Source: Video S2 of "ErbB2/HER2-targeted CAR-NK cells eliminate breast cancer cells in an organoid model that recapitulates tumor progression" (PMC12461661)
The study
The authors grow organoids from mammary epithelial cells of CKP mice and modify them with human ErbB2 (HER2) and Cre recombinase, which switches on Kras G12V and deletes Tp53 (EC-CKP organoids). They test how NK-92/5.28.z cells, a human NK cell line carrying an ErbB2-specific chimeric antigen receptor (CAR), act on them.

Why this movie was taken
It is the ErbB2-expressing condition of a time-lapse co-culture; a companion movie shows ErbB2-negative C-CKP organoids. One intact EC-CKP organoid carrying Luc2-sfGFP (yellow) is filmed with NK-92/5.28.z cells labelled with CellTrace Far Red (magenta). A caspase-3/7 substrate in the medium becomes fluorescent when cleaved (cyan). Single panel; confocal maximum intensity projections, 20x, processed with an edge-finding filter, so outlines are emphasised. One image every 15 min for about 12 h. The printed clock runs 00:00 to 11:45; the caption calls it minutes:seconds, but the stated interval fits hours:minutes. No scale bar is visible.

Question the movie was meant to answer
What happens to the organoid, the NK cells and the caspase signal during co-culture, when, and where?

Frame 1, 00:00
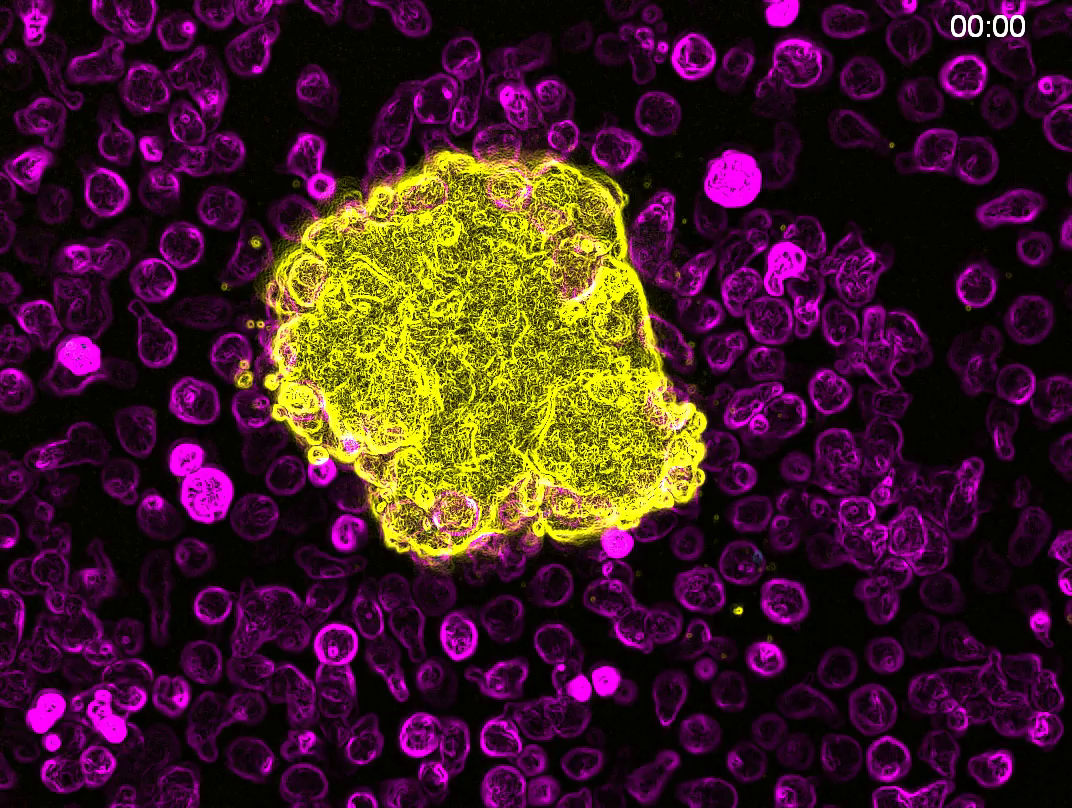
The system pits a mouse mammary tumour organoid against human killer lymphocytes. The EC-CKP epithelial cells combine Kras G12V and p53 loss with human ErbB2, the surface antigen recognised by the CAR on the NK-92/5.28.z cells. The CAR signals through CD28 and CD3-zeta domains (PMC8004684); in such cells, binding is known to polarise lytic granules toward the target, and perforin then admits granzymes, which can activate caspase-3 directly or through mitochondria. Wild-type p53 promotes granzyme B-induced apoptosis in breast tumour cells (PMC6754511), so its deletion could blunt this route. The movie asks whether contact killing can dismantle a cohesive, multicellular epithelium, and whether death starts at the exposed rim.

At the start the organoid is still one cohesive, lobed mass, its sfGFP filling it to a sharp border, so most cells have kept their membranes intact. Rounded cells or blebs bulge along the rim, and a few sfGFP-bearing particles lie outside, so slight damage or shedding may predate filming. NK cells surround it densely, some rounded, others elongated with tails as motile lymphocytes are, and some in clusters. Several already touch the rim, and CellTrace patches overlap its edge, though a projection cannot tell invasion from cells lying above or below. Caspase-3/7 signal is almost absent, limited to faint specks at the rim and near one NK cell: contact has begun, but widespread apoptosis has not.

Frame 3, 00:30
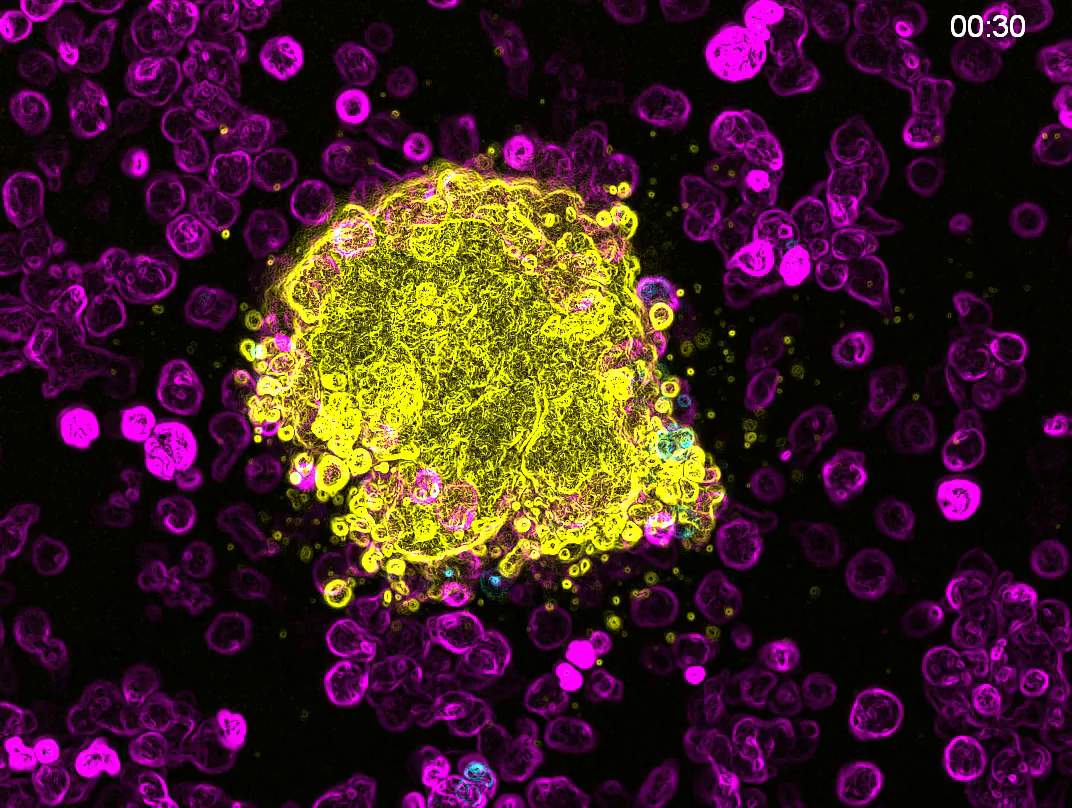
The NK cells have begun killing the organoid from its exposed surface. Within the first 15 min, epithelial cells round up and bleb at several places at once: on the lower right lobe, at the lower left corner and on the left flank. By 00:30 the damage spans most of the lower rim and both flanks, and the sfGFP-bearing fragments in the medium have risen about fourfold. The core remains cohesive, as expected if killing needs direct contact. CellTrace-labelled cells sit among the blebbing cells, so CAR-triggered release of perforin and granzymes is the likely cause, though the synapses themselves are not resolved.

Caspase-3/7 activity now appears in a few rim cells and fragments, mostly on the lower right lobe. Many blebbing cells still lack it: membrane damage or other granzyme targets may act first, or the substrate may need time to accumulate. A CellTrace-positive cell at the rim and a distant NK cluster also carry caspase signal, so some effectors may be dying, or overlapping debris. Other NK cells are gathering into clumps away from the organoid, so not all are engaged.

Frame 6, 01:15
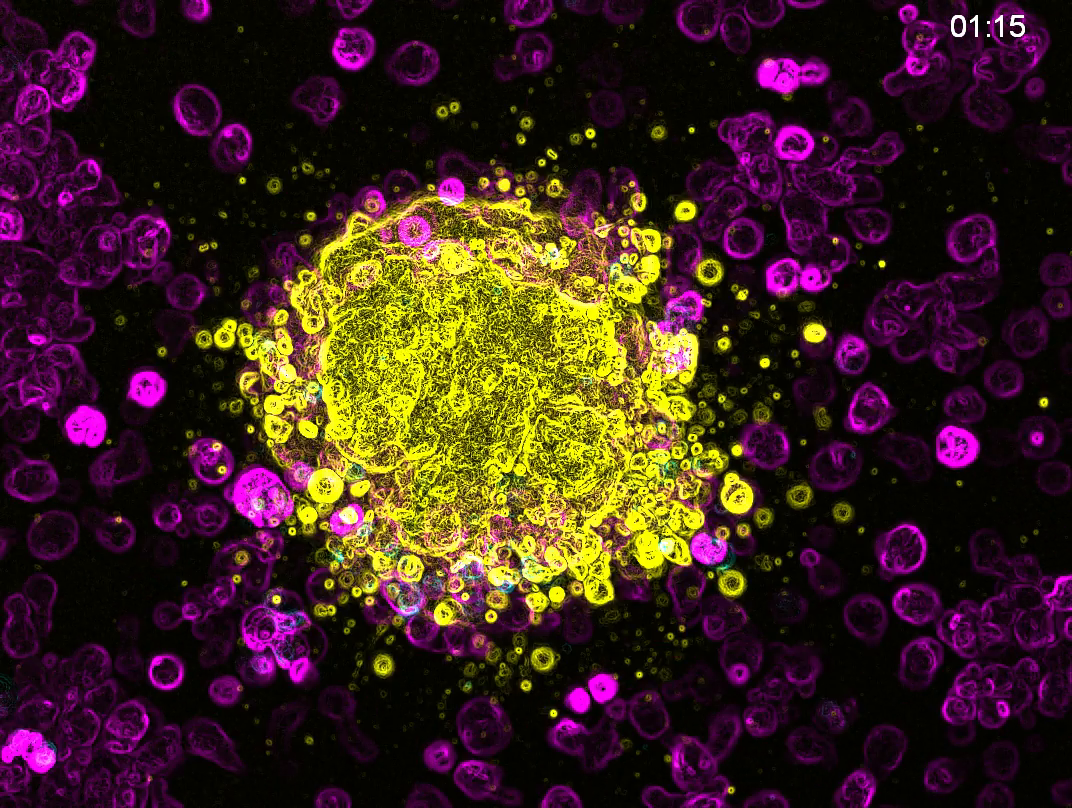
The killing front now runs around almost the whole organoid and is eating inward. The lower lobes break up first, then between 00:45 and 01:00 rounding and blebbing spread along the upper side, where only part of the border stays smooth. The corners of the mass disappear, leaving a smaller, rounder cohesive core inside a loose shell of swollen epithelial cells and fragments. CellTrace-labelled cells lie within this shell, and one large effector moves in to touch the lower left rim. Detached cells probably expose new targets beneath them, though dying neighbours may also weaken adhesion.

Many fragments remain sealed enough to hold sfGFP, which fits apoptotic blebbing better than outright lysis. Caspase-3/7 activity appears in more places along the lower rim and flanks but stays patchy, so visible breakup still outpaces the reporter. Some of it again overlaps an NK cluster. sfGFP particles also overlap a few NK cells; they may be stuck debris, membrane taken from targets, or simply superimposed.

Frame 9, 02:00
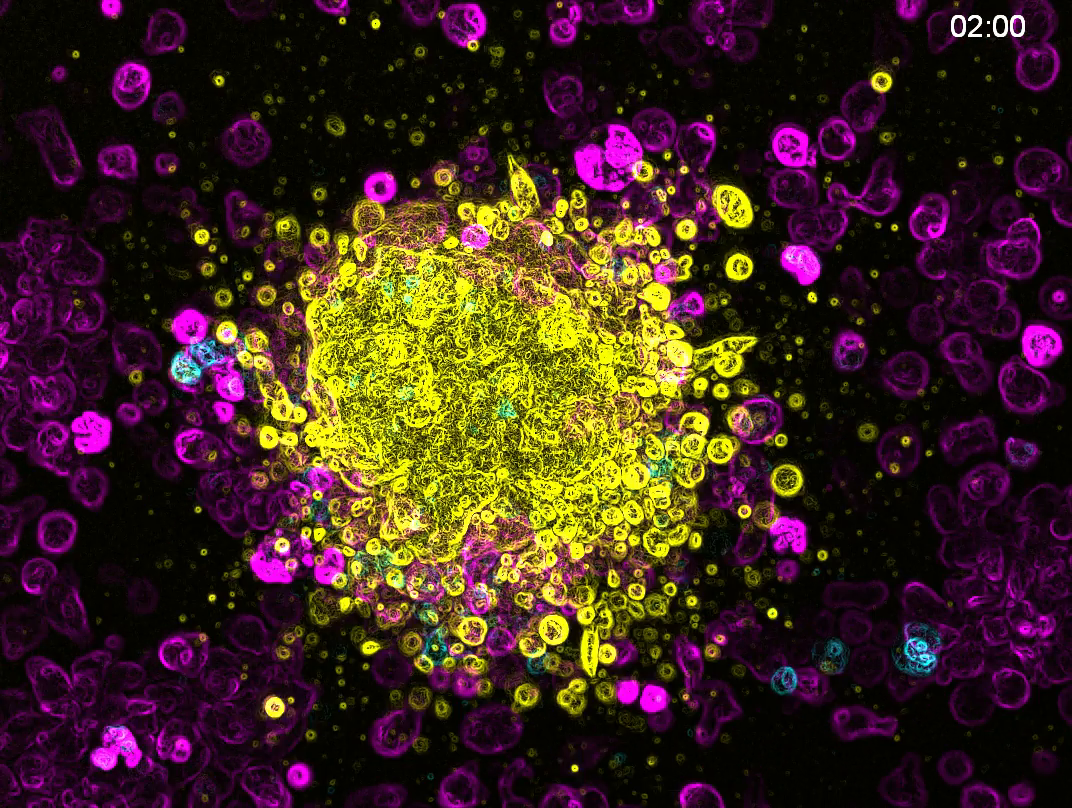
The NK cells strip off the organoid's last protected side, and the dying shell comes apart faster than the core shrinks. The smooth upper border present at 01:15 is gone by 01:45, leaving exposed the dim marginal zone that already lay inside it, where CellTrace and weak sfGFP overlap; rounded epithelial cells and fragments spread farther outward, especially below. The intact ErbB2-negative organoid of the companion movie has a similar dim rim overlapped by NK cells, so the zone itself does not prove death; the loss of its border is the change. Lost cell-cell adhesion probably adds to direct killing here. A large CellTrace-bright cell or clump also reaches the upper rim. A few epithelial cells at the edge become pointed or spindle-shaped by 02:00; they may be survivors crawling out or cells stretched by neighbours.

Caspase-3/7 activity begins to appear as small patches over the core between 01:30 and 02:00, so apoptosis may be reaching inward, though a projection could place these cells on its surface. The brightest caspase signal lies outside the mass, in cells with little sfGFP, some beside or overlapping CellTrace. This strengthens the possibility that some effectors are dying, but targets that leaked their sfGFP would look similar.

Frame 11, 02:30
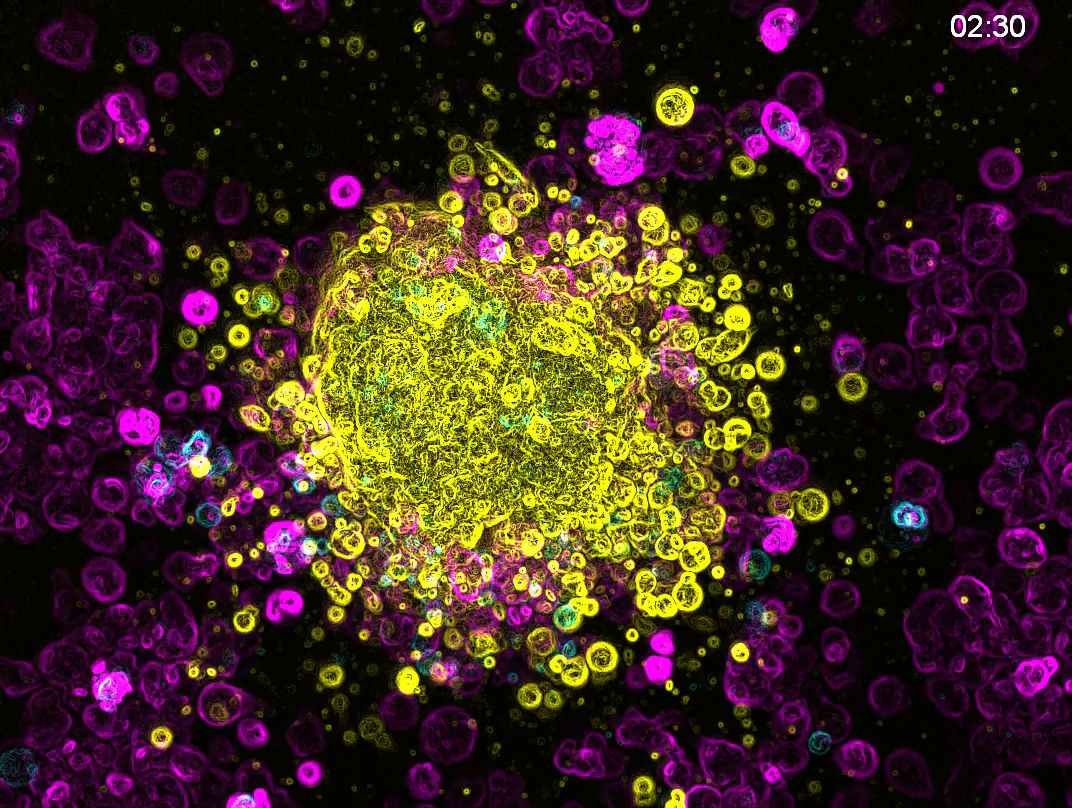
The organoid's right flank now comes apart: its packed epithelial cells let go of the core and drift outward as rounded, swollen cells. Between them and a newly distinct core edge, a loose zone opens that holds CellTrace signal, weak sfGFP and small fragments. NK cells or their debris probably occupy the gap, but loss of adhesion by dying cells could open it too. The core itself shrinks only slightly.

The spindle-shaped cell on the right flank shortens by 02:15 and is plump by 02:30, and the lower one is no longer recognisable, while the upper one persists, thinner. This weakens the idea that they are survivors crawling out.

Caspase-3/7 activity strengthens in a patch over the upper core, supporting apoptosis reaching cells there, though depth remains unknown. Caspase signal also overlaps CellTrace-bright cells beyond the upper right flank from 02:15, again suggesting that some effectors die. The large CellTrace-bright body near the upper rim turns lobed without entering the organoid; it could be a cluster or a blebbing cell.

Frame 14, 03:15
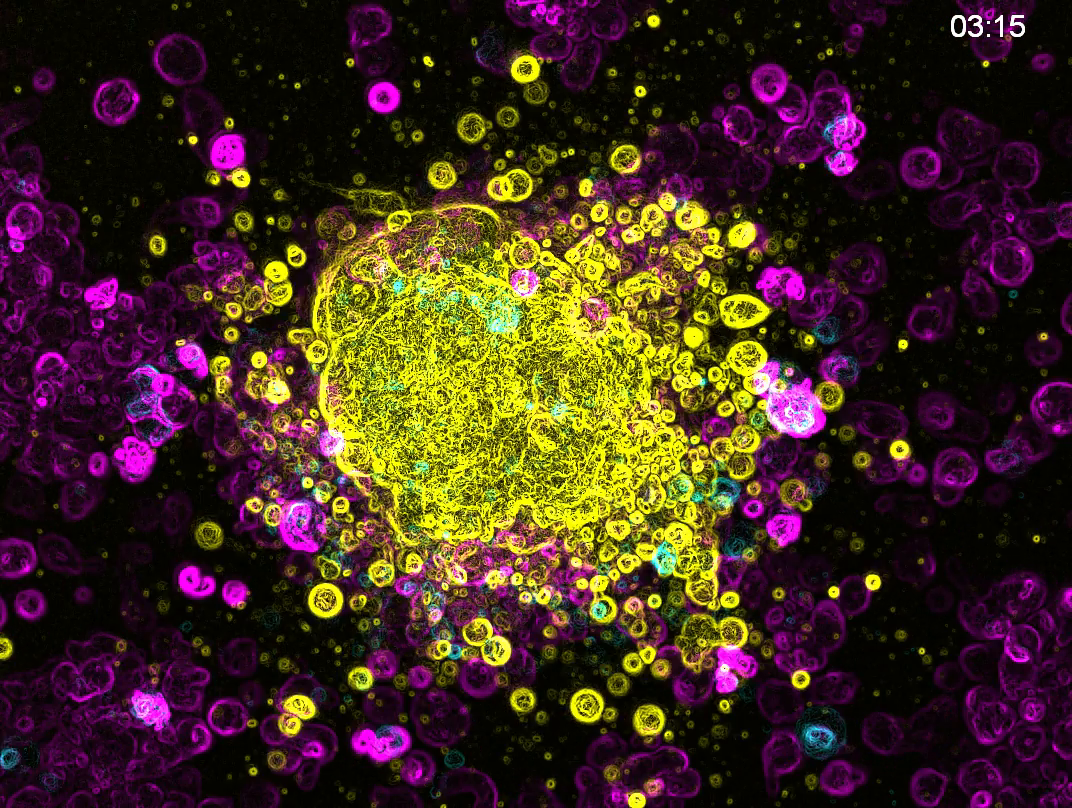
The core now holds its ground: breakup slows, and the surviving epithelium re-forms a smooth, continuous edge along its left, lower and upper left sides by 03:00 to 03:15. Its overall outline barely shrinks. Shedding of damaged cells may have exposed an intact layer that is probably still joined and contractile, or fewer NK cells may be reaching new targets. On the right flank, the loose gap does not widen as my last note implied; small sfGFP-bearing bodies and rounded cells fill it by 03:15, probably from blebbing or resettled debris.

The caspase patch over the upper core strengthens and small spots appear elsewhere over the core, so caspase-positive area there roughly triples from 02:30, though it is still only about 5% of the core's centre. More cells are probably activating caspases, at the surface or deeper. Activity also brightens among detached cells at the lower right flank.

A large CellTrace-bright body appears at the right flank at 02:45 and stays there, overlapping sfGFP and caspase signal. It could be NK cells clustered on dying targets, or dying effectors. The upper spindle-shaped cell gives way to a plump, beaded form by 03:00, though another slender cell extends from the upper left rim.

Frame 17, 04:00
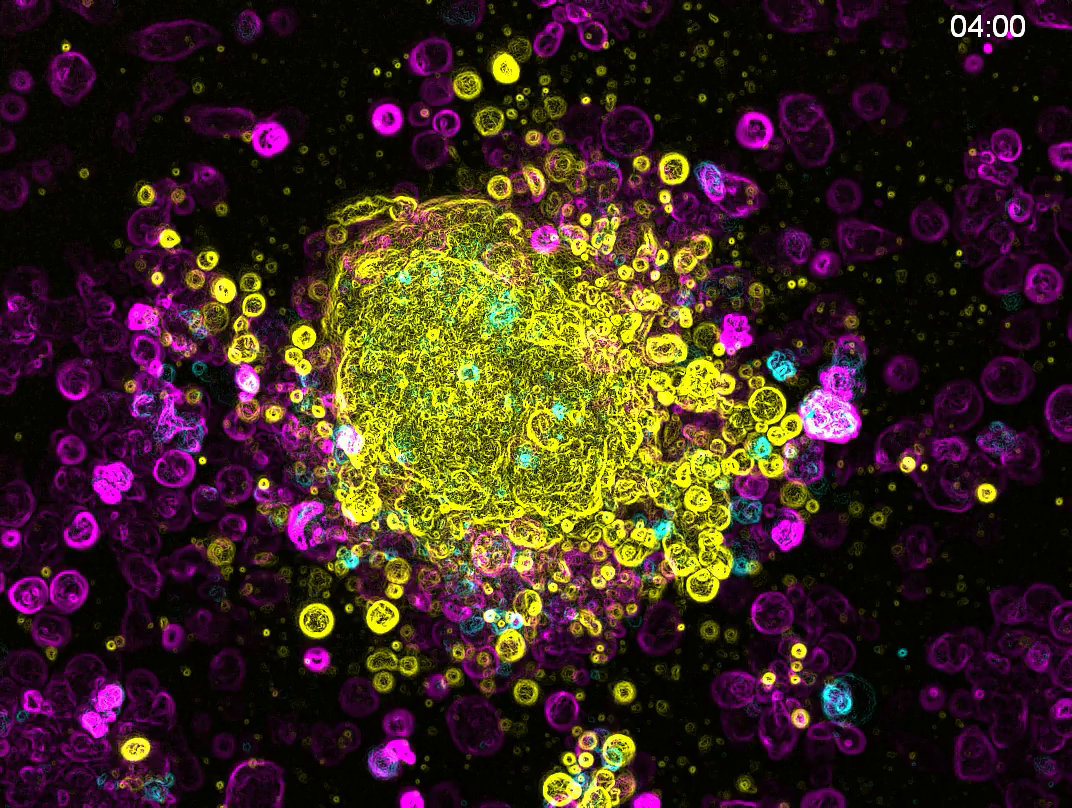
The organoid's pause is ending: its surviving core loosens again, so the smooth edge seen at 03:15 was not lasting protection. The left border holds until 03:30, then grows uneven, and rounded epithelial cells bulge from the lower left corner by 04:00. The core narrows only modestly. On the right flank, the packed small bodies thin out while larger rounded cells gather farther out, probably through continued blebbing and lost adhesion.

Caspase-3/7 activity over the core changes from mainly one upper patch to several separate spots by 03:45 to 04:00. This suggests individual cells entering apoptosis rather than a wave spreading from that patch, though they may lie on the surface.

A CellTrace-bright body at the left rim gains strong caspase signal by 04:00, which fits a dying effector or an NK cell overlapping a dying target. The right-flank body shifts outward, still caspase-positive. The slender upper left cell shortens, points outward at 03:45, then lies along the rim, so sustained escape is unlikely.

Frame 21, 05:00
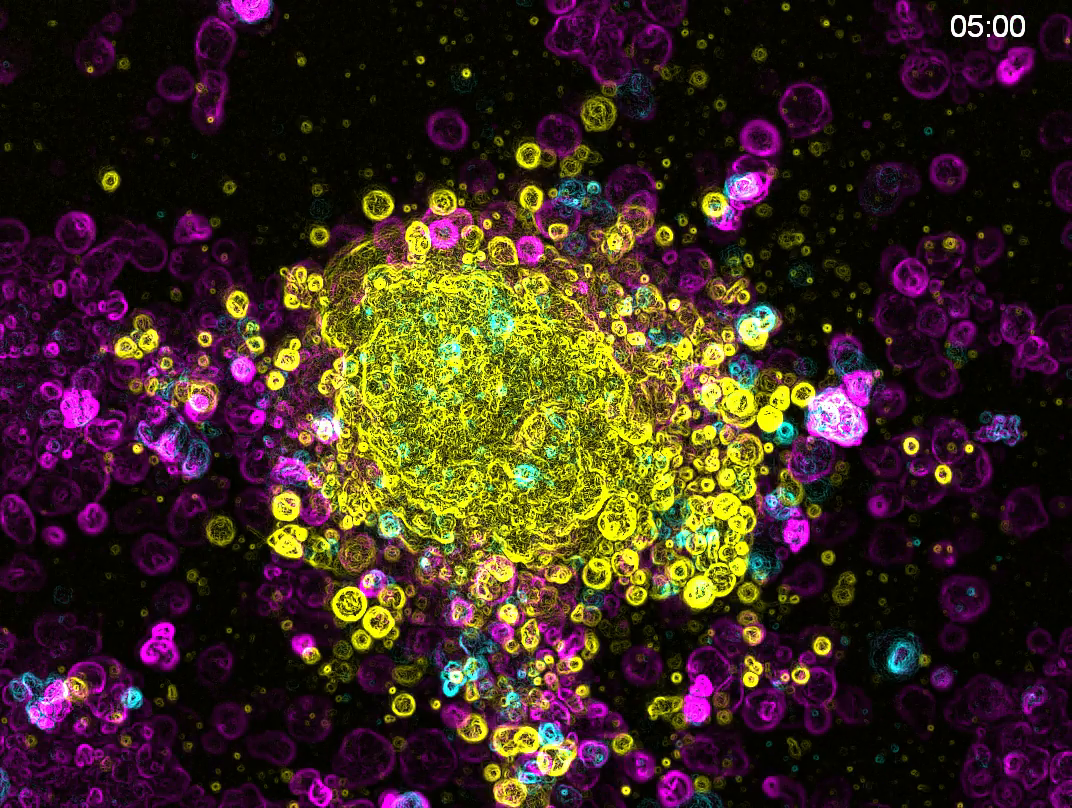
The epithelium changes mainly at its upper end, where the core loses its top edge and becomes smaller and rounder. The upper left border dims from 04:30, and by 05:00 it is a hazy shoulder of weak sfGFP and CellTrace outside a lower core edge. CellTrace-bright cells and rounded epithelial cells line this side, so renewed NK attack, sfGFP leakage or failing adhesion could each contribute. The intact ErbB2-negative companion organoid also has a dim margin overlapped by NK cells, however, so this shoulder may instead be thin living margin with NK cells above or below it. The left and lower edges shed more small rounded bodies.

Caspase-3/7 spots over the core become more numerous, supporting scattered cell-by-cell apoptosis rather than a single wave, though depth is still unresolved. Beyond the left flank, a CellTrace-positive cluster with little sfGFP gains caspase signal in a swollen-looking part from 04:15 and keeps it, strengthening the case that some effectors die.

NK cells thin out in patches at the upper and lower left while remaining crowded beside the left flank, perhaps by migration or passive clumping. A spindle-shaped epithelial cell stands off the upper rim at 04:15 but is no longer recognisable by 04:45, again arguing against sustained escape.

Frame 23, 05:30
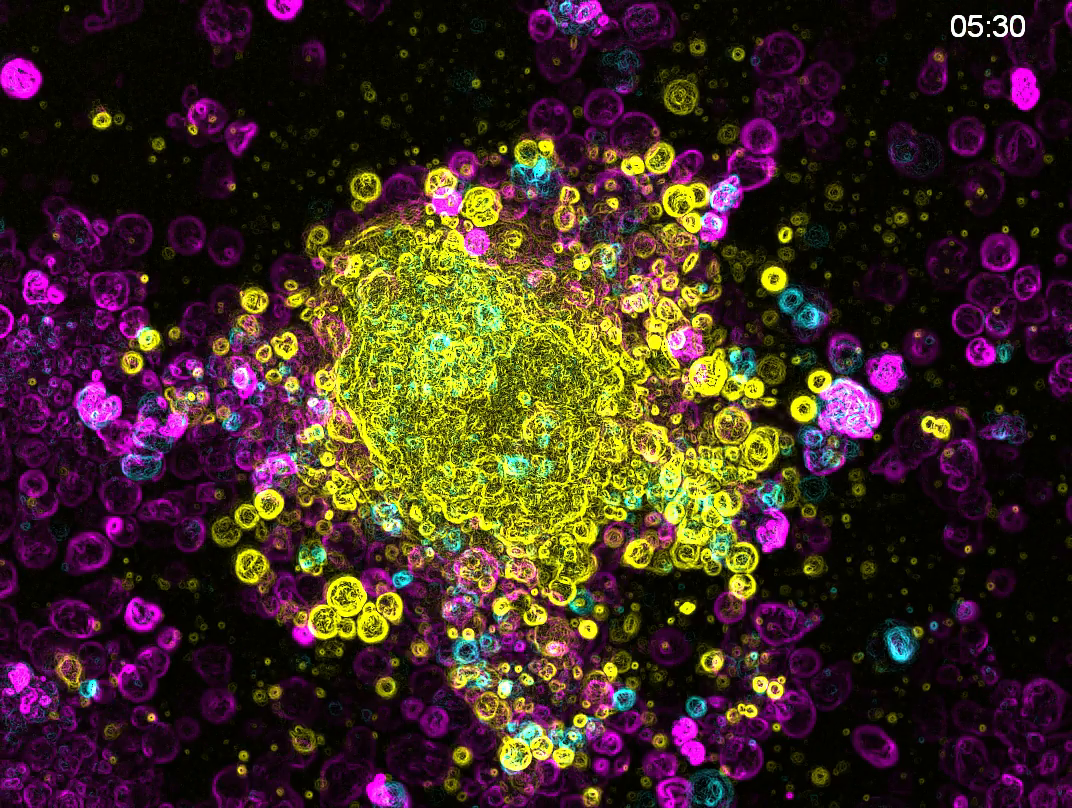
The organoid's remaining epithelium changes shape as it comes apart. The core becomes wedge-like, retreating along its upper right and lower left sides while rounded cells bulge from its lower end. Along the upper right, rounded cells and a mixed zone of weak sfGFP and CellTrace separate from a new oblique edge, probably through continued killing and lost adhesion. The upper left shoulder, which looked lost at 05:00, instead regains dense sfGFP texture by 05:30, so surviving epithelium there either shifted into view or still held together.

Caspase-3/7 spots persist over the core without multiplying further, so apoptosis remains scattered. Beyond the right flank, two caspase-positive bodies that overlapped an sfGFP-bearing cell at 05:00 stand apart by 05:15, with faint CellTrace but little sfGFP. They may be dying effectors, although targets that lost sfGFP remain possible. The large CellTrace-bright body nearby stays in place and keeps its caspase signal, as expected if its cells, or targets stuck to them, remain in late apoptosis.

